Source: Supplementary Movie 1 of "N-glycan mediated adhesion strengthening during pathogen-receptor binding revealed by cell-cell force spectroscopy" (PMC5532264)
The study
The authors use an atomic force microscope (AFM) to press a single Candida albicans yeast cell against a single host cell and pull it away, measuring how strongly the two adhere. They ask what the pathogen receptor DC-SIGN, its domains and its sugar chains contribute to the binding.

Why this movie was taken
It illustrates the measurement on human immature dendritic cells (imDCs), grown from blood monocytes and attached to glass. Brightfield, single panel, no fluorescent markers. The large dark triangle is the tipless cantilever, coated with concanavalin A; one heat-inactivated yeast cell (about 4.7 µm) is attached underneath its apex. The yeast is brought into contact with a flat part of an imDC for 5 s at a time. No blocking treatment is mentioned. Some debris is visible in the medium. Scale bar 10 µm; the printed clock runs from 00:00:00 to 00:00:28, apparently h:min:s; 58 frames, so about 0.5 s apart.

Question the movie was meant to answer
How is the yeast positioned on and removed from a chosen dendritic cell, and does the cell visibly change when this is done?

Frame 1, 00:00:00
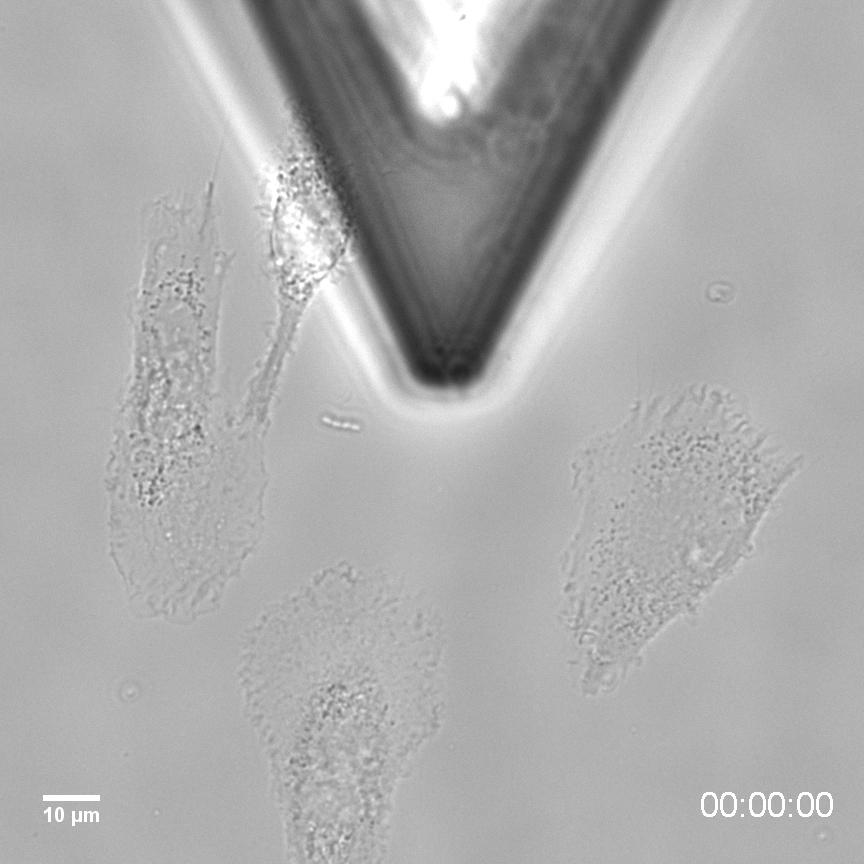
Immature dendritic cells sample their surroundings for microbes, and this experiment tests the first step, the grip between one cell's surface and one yeast. DC-SIGN, a membrane lectin, is known from other work to form tetramers that bind, with calcium, the mannose-rich chains of the *Candida* wall. Other receptors, such as the mannose receptor and dectin-1, may contribute, and killing the yeast by heat is known to expose more of dectin-1's ligand, β-glucan, and more mannan for concanavalin A (PMC4324242). Concanavalin A on the cantilever probably holds the yeast by these mannans. Because the yeast is dead, it cannot grow or form hyphae, so any active response must come from the host. A 5 s contact should favour early bonds over engulfment, which in immature dendritic cells given yeast-wall particles took about an hour on average (PMC2820528).

At present the dendritic cells appear undisturbed. Three are spread flat on the glass, with granules and vesicles packed around the cell centre and thin, finely ruffled margins, as expected of adherent cells with active actin edges. A fourth, beside the cantilever arm, has a thicker, more refractile body and a long, narrow process. The cantilever apex lies over bare glass between cells and is blurred, so it is probably held above their plane. A faint rounded outline of roughly yeast size lies inside the apex and may be the yeast, since no cell is beneath it here, but it is too blurred to be sure, and no contact has begun. Brightfield cannot show DC-SIGN itself.

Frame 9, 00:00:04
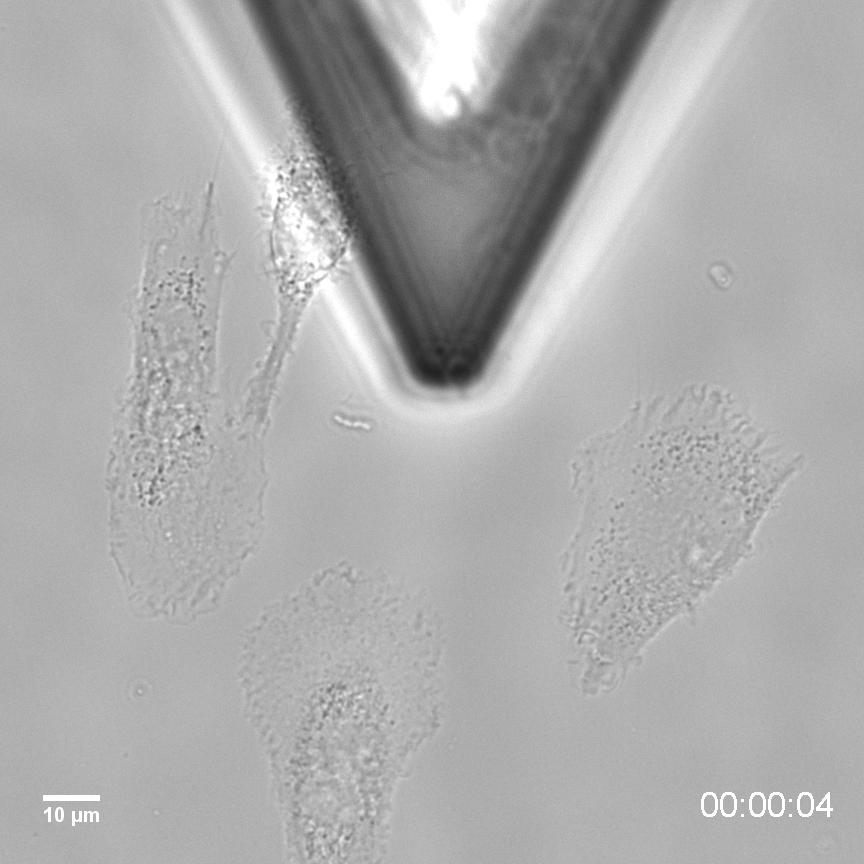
The dendritic cells remain at rest, and no yeast contact has begun: the cantilever apex still lies over bare glass between them. Their outlines, granule clusters and the narrow process of the thicker cell hold their positions, consistent with firm attachment to the glass, while loose particles in the medium drift a couple of micrometres. This steadiness doesn't mean the cells are inactive. In other crawling cells, actin-driven edges usually advance only micrometres per minute, so 4 s of normal ruffling would shift a margin by perhaps a few tenths of a micrometre at most, which is hard to detect here.

The interval therefore gives a short baseline before contact. A sudden, larger displacement at the moment of touch or withdrawal would more likely be mechanical pulling or indentation than crawling, although receptor signalling could begin without any visible change in shape.

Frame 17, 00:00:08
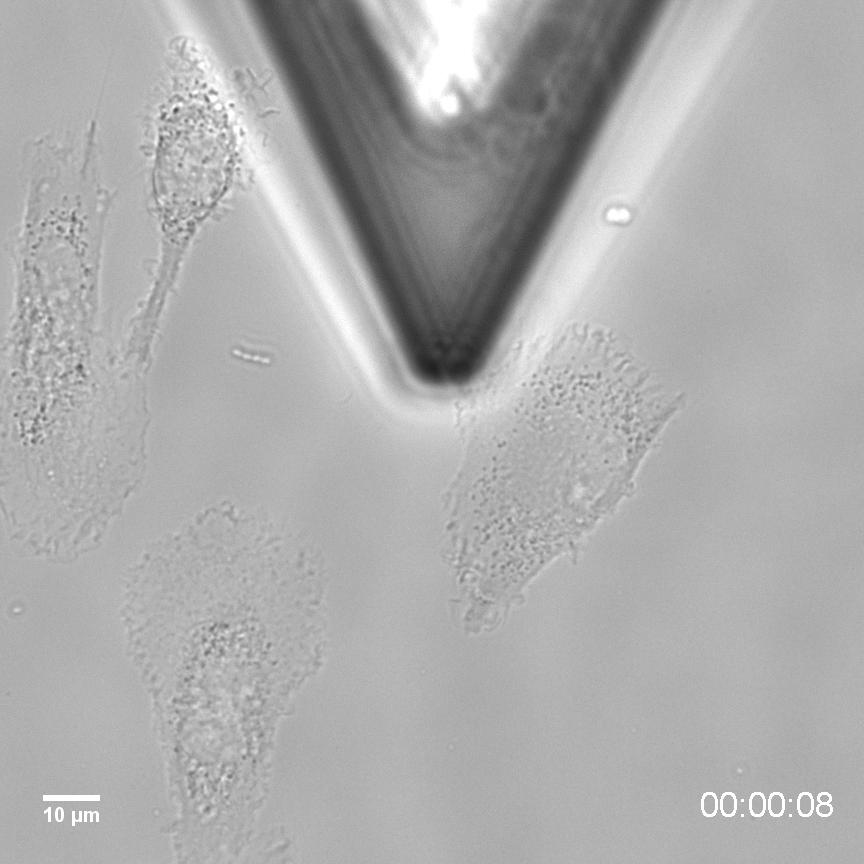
The dendritic cells are being carried to the yeast; they are not crawling. From about 6 s, all four shift together by roughly 23 µm in about 2 s relative to the cantilever, hundreds of times faster than typical crawling, so the stage is moving the glass. Each cell keeps its outline, granule pattern and spacing from its neighbours, so their adhesions hold and the transport causes no visible detachment or retraction. The loose chain-like debris lags a few micrometres behind them.

The cell chosen for testing is probably the broad, spread one whose ruffled margin now reaches the cantilever apex. Its granule-rich interior is still farther away. Overlap in this view does not prove touch: the apex stays blurred, and nothing shows indentation or pulling, so receptor binding has probably not begun.

The thicker cell looks much less bright once clear of the cantilever's halo, so its earlier refractile appearance was partly optical.

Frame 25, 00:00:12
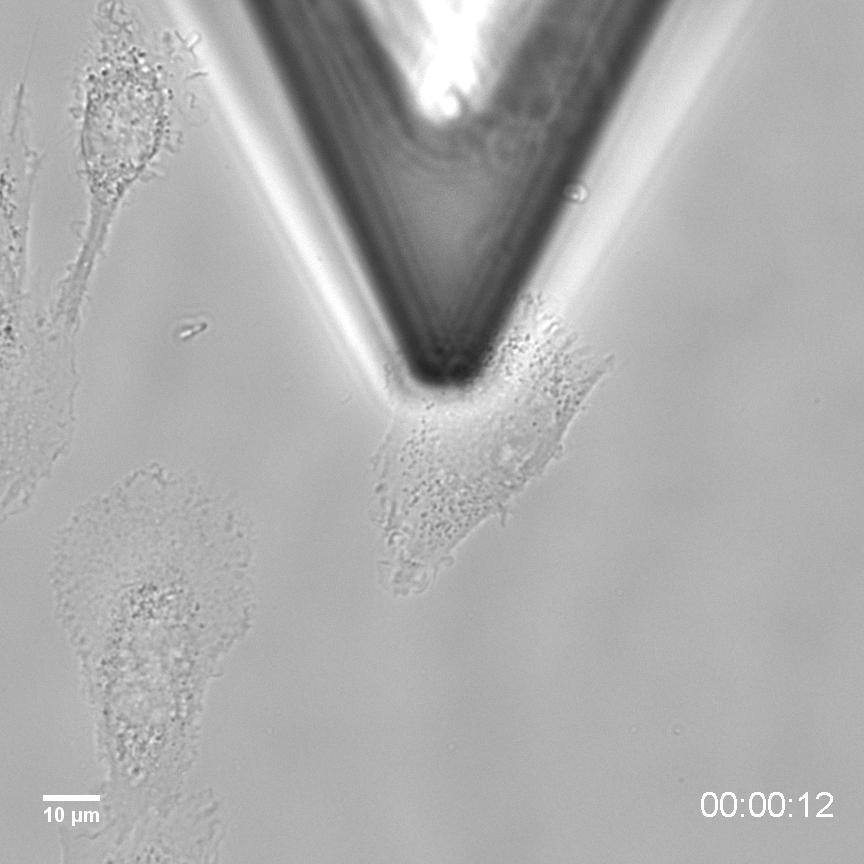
The target dendritic cell is now in position for a test of its surface, with the cantilever apex over its interior instead of its ruffled edge. The stage carries all the cells about another 14 µm together, finishing by about 9 s, then stops. The apex ends over a region between the thin margin and the nuclear area, near the granules. This is probably the flat part chosen for contact, where the yeast should meet well-anchored membrane backed by cortical actin.

During the roughly 3 s pause, the cell's margin, pointed corner and granules hold their places, with no visible dent, recoil or gathering of membrane toward the apex. The apex keeps the same soft focus throughout, so the yeast has not visibly begun to descend and DC-SIGN is unlikely to have met it yet. The brighter granules beside the cantilever reflect its halo, not activation. The loose debris chain turns and drifts while the cells stay still, as expected of a particle free in the medium.

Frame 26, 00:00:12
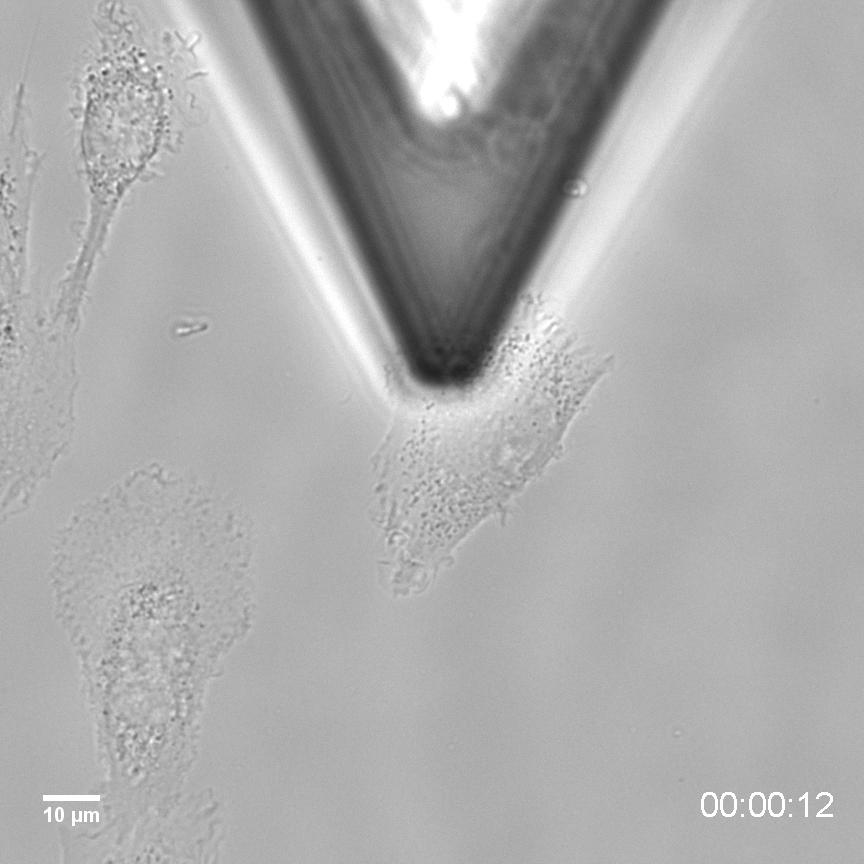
The target dendritic cell does not visibly change over this half-second. Its pointed corner, ruffled margin and individual granules keep their places beside the cantilever apex, while free particles in the medium turn or drift about 1 µm. The cell and its neighbours are therefore still held by their adhesions to the glass, and nothing is pulling or pushing the membrane sideways enough to see.

The apex is equally dark and blurred in both frames, with no change since the stage stopped, so the yeast is probably still held above the cell and contact has not begun. The still granules agree with this, although alone they would not exclude a very light touch: lectin-mannan bonds can form in well under a second in other systems, and the first few would join the surfaces over nanometres. A firm press by a 4.7 µm yeast should dent the cortex mainly downward, out of sight under the cantilever, and push nearby cytoplasm outward, which makes the granules beside the apex a useful gauge of contact.

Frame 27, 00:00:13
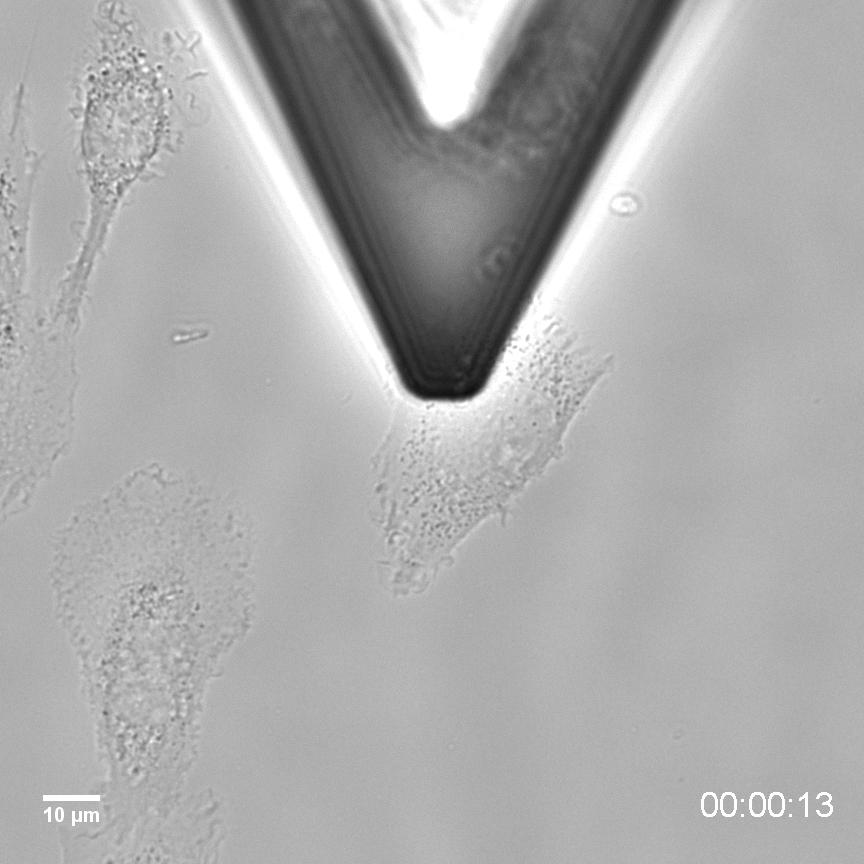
The yeast is now being lowered onto the target dendritic cell and must be close to its surface, though the cell is not yet visibly pressed. The cantilever's edges and apex sharpen abruptly while the cells stay equally in focus, so the cantilever has dropped toward their plane. A free particle beside it moves outward by roughly 9 µm, consistent with medium being displaced by the descent.

The dendritic cell tolerates the approach without strain: granules within about 14 µm of the apex, the pointed corner and the margin all keep their places, so the flow itself does not move the cell's contents or shear it from the glass. If the yeast is already touching, the load is still light. Such a touch would bring DC-SIGN and other lectins within reach of wall mannans, but contact remains an inference here, since the yeast is hidden and brightfield shows neither force nor bonds.

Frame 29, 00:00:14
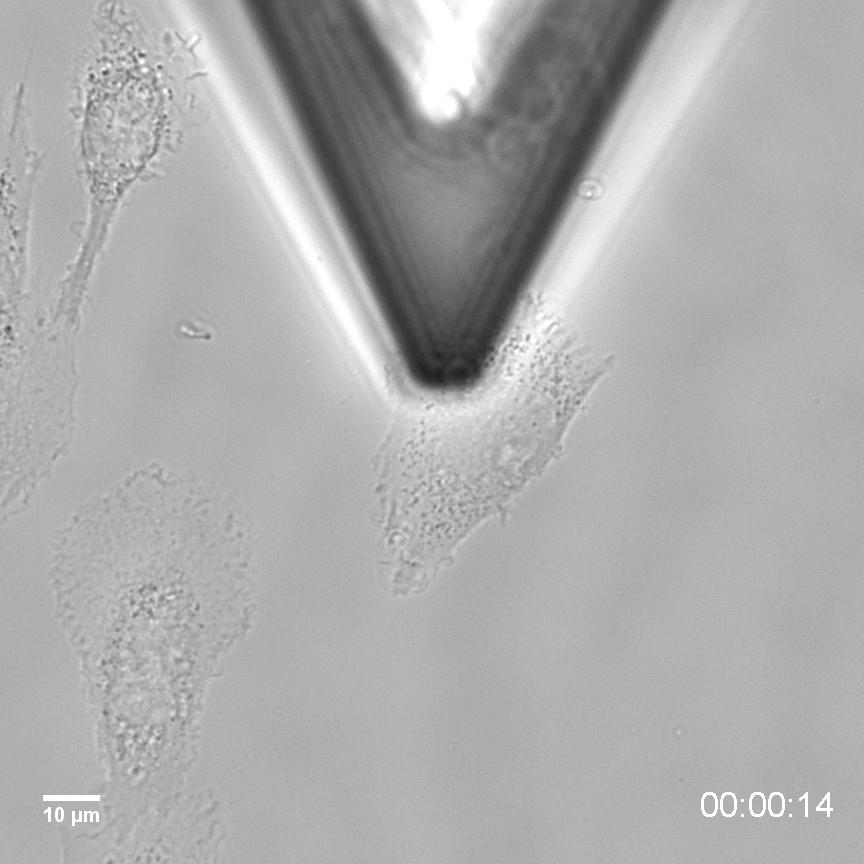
The yeast has now pressed the target dendritic cell and is being lifted away, and the cell shows it: its contents are pushed aside and then spring partly back. At 13.5 s the cantilever is sharper and slightly farther forward than half a second earlier, and granules in the thin cytoplasm just beyond the apex shift outward together by about 0.3 µm, the nearest by up to about 0.8 µm. The shift fades with distance, to almost nothing beyond about 18 µm, and neighbouring cells do not move. By 14 s the cantilever has blurred, its apex has drawn back roughly 2 µm, and about half of the granule shift has recovered. Flow is unlikely to be the cause, because the stronger outward flow of the descent left these granules still.

This is what a load on the soft cortex should do: membrane is dented down out of sight and cytoplasm is squeezed sideways, then recoils as a viscoelastic body. The yeast under the apex is the likely presser, though it is hidden. The pointed corner and outer margin keep their places, so the cell's adhesions to the glass hold. The load lasted less than about 1 s, so this was a firm, brief touch, probably to find the surface, and not the 5 s contact. It was still long enough for some lectin-mannan bonds. The free particle is drawn inward by about 9 µm, as medium fills the space beneath the rising cantilever. A faint round outline at the apex, seen there over bare glass too, is carried by the cantilever and may be the yeast.

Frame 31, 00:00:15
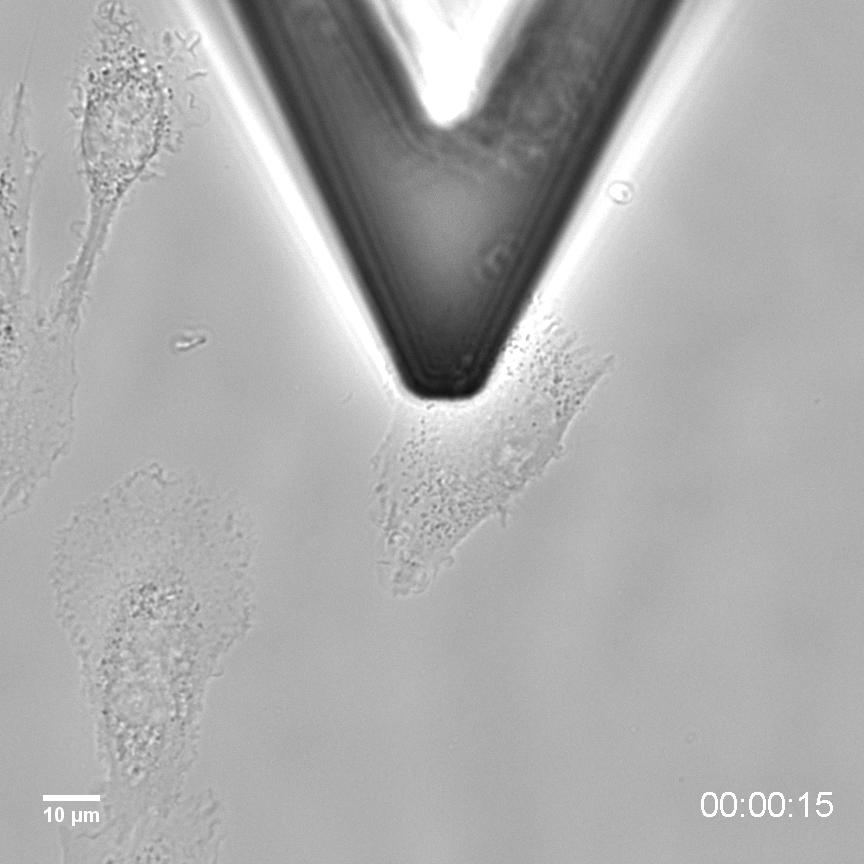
The yeast is probably being lowered onto the dendritic cell again, giving its lectins a second chance to engage wall mannans. After staying blurred through the first half-second, the cantilever sharpens and its apex returns about 2 µm forward, while the free particle beside it moves outward by roughly 5 to 6 µm, again consistent with displaced medium. The cantilever is not yet quite as sharp as in the first touch, so it is probably still descending.

The dendritic cell has meanwhile gone on recovering from the first press. Granules beside the apex continue to creep back and end about 0.1 µm outside their original positions, roughly a third of the peak shift. A fast recoil followed by a slower, incomplete one fits a viscoelastic cortex and cytoplasm. The pointed corner and ruffled margin hold their places, so the touch left no large change in shape, and nothing shows the earlier lift dragging the cell. A yeast-sized ring is again visible under the cantilever, but it sits well behind the apex and comes into view whenever the cantilever does, so it is probably debris stuck there.

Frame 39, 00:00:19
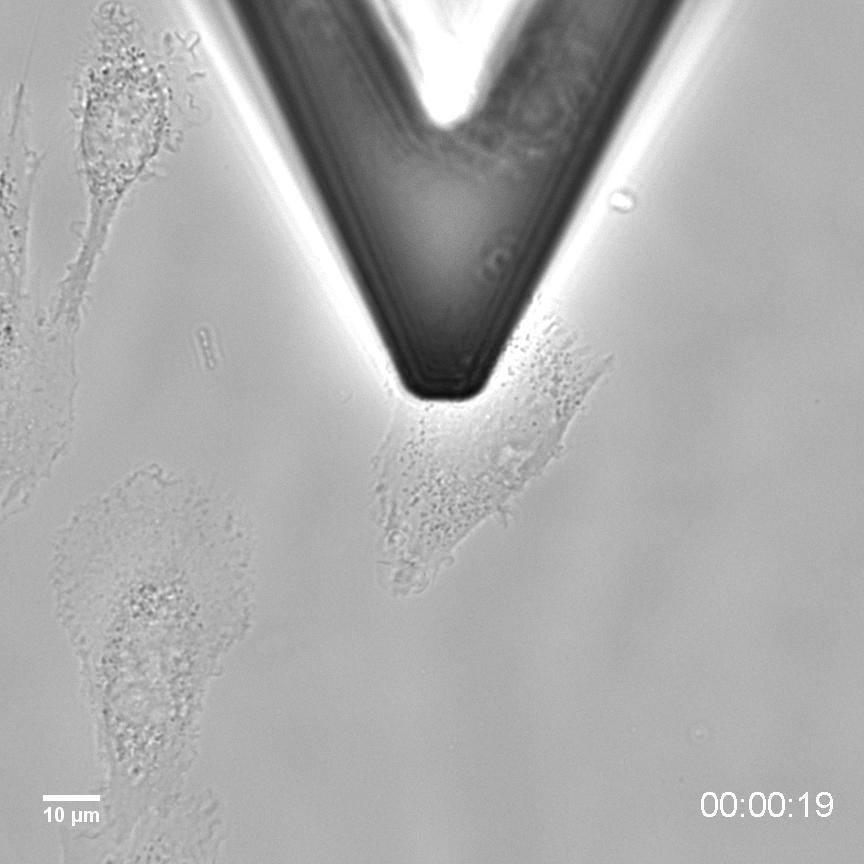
The dendritic cell is now probably in its sustained contact with the yeast, giving its lectins several seconds to build up bonds. The cantilever stays sharp with its apex essentially fixed for about 4 s, close to the stated 5 s hold and much longer than the first touch. Its apex rests slightly less far forward than at the peak of that touch, and granules beside it end only about 0.05 µm farther out than between the two lowerings, against about 0.3 µm then, so the cell is being held under a gentler press. The free particle only drifts 1 to 2 µm and the debris chain slowly turns, without the fast push or pull that accompanied vertical moves.

The cell shows no clear active response: its pointed corner and ruffled margin keep their places, its granules jostle no more than those of its neighbours, and no membrane visibly gathers toward the apex. During such a hold, DC-SIGN, known from other work to sit in nanoscale clusters in the membrane (PMC7923000), could engage wall mannans at many points as the soft cortex yields and the contact area grows. That would be invisible here, as would an early actin response beneath the opaque cantilever. The stillness argues only against large-scale spreading or retraction. Contact during the hold is still inferred, but it is well supported, because the same patch gave way at nearly the same cantilever height.

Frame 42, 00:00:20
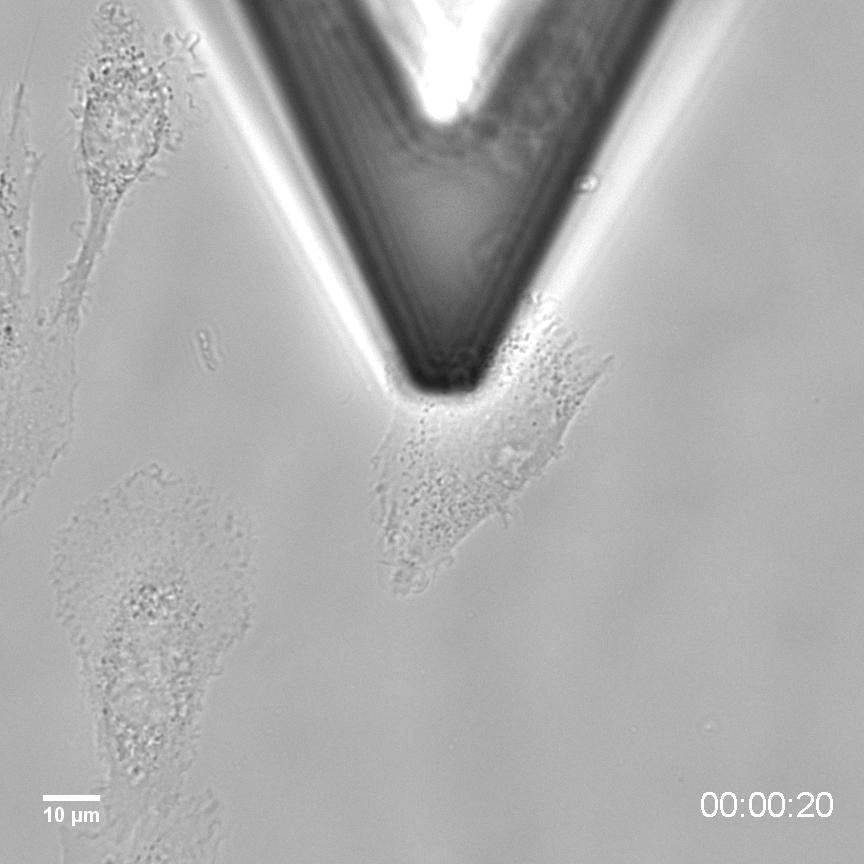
The dendritic cell is now having its bonds with the yeast pulled on, after a probable contact of close to the stated 5 s. The cantilever stays sharp until the last half-second, then abruptly blurs and its apex draws back about 1 µm, while the free particle beside it is drawn inward by about 7 µm, as in the first lift.

The cell's pointed corner and ruffled margin hold their places, and granules beside the apex move inward by no more than about 0.05 µm, which fits a shallow dent relaxing. Its anchorage to the glass therefore withstands the pull. Bonds formed by DC-SIGN and other lectins may be breaking in succession, and in AFM work on monocytes membrane tethers also carry the pull before failing (PMC3656870). Complete separation is therefore not shown.

A faint ring roughly the size of the yeast appears at the apex, as it did in the earlier lift and while the apex lay over bare glass. It therefore travels with the cantilever and is probably the yeast, although granules seen past the blurred edge now add to the mottling. The ring farther back fades with the cantilever and is probably debris stuck to it.

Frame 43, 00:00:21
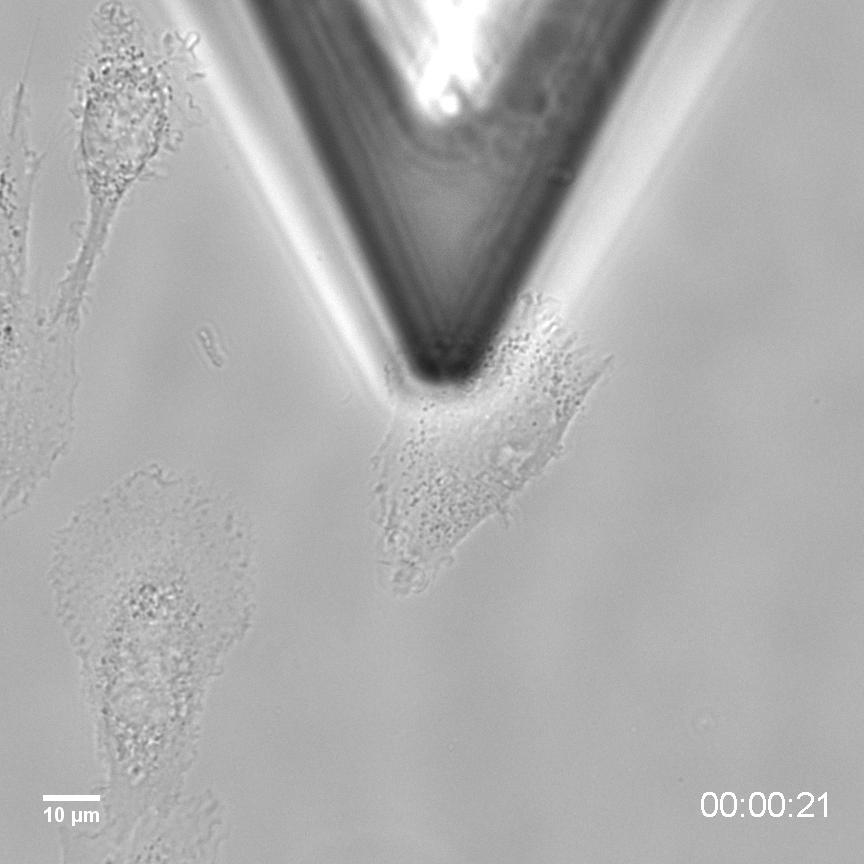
The dendritic cell is probably being freed from the yeast as the lift continues, with any remaining bonds or membrane tethers stretched further. The cantilever blurs more and its apex draws back another 1 to 2 µm, while the free particle beside it moves inward by about 5 µm, again consistent with medium filling the space beneath a rising cantilever.

The dendritic cell does not follow it: granules beside the apex, the pointed corner and the ruffled margin keep their places, and no membrane is visibly drawn into a fold or strand. Its adhesions to the glass and its cortex therefore withstand the pull, which suggests that any failure is local, either at lectin-mannan bonds or where membrane peels from the cortex into thin tethers. Such tethers can extend for many micrometres in other AFM experiments and would be hard to see here, so full separation is likely but not proven. The faint ring at the apex is now too blurred to confirm as the yeast.

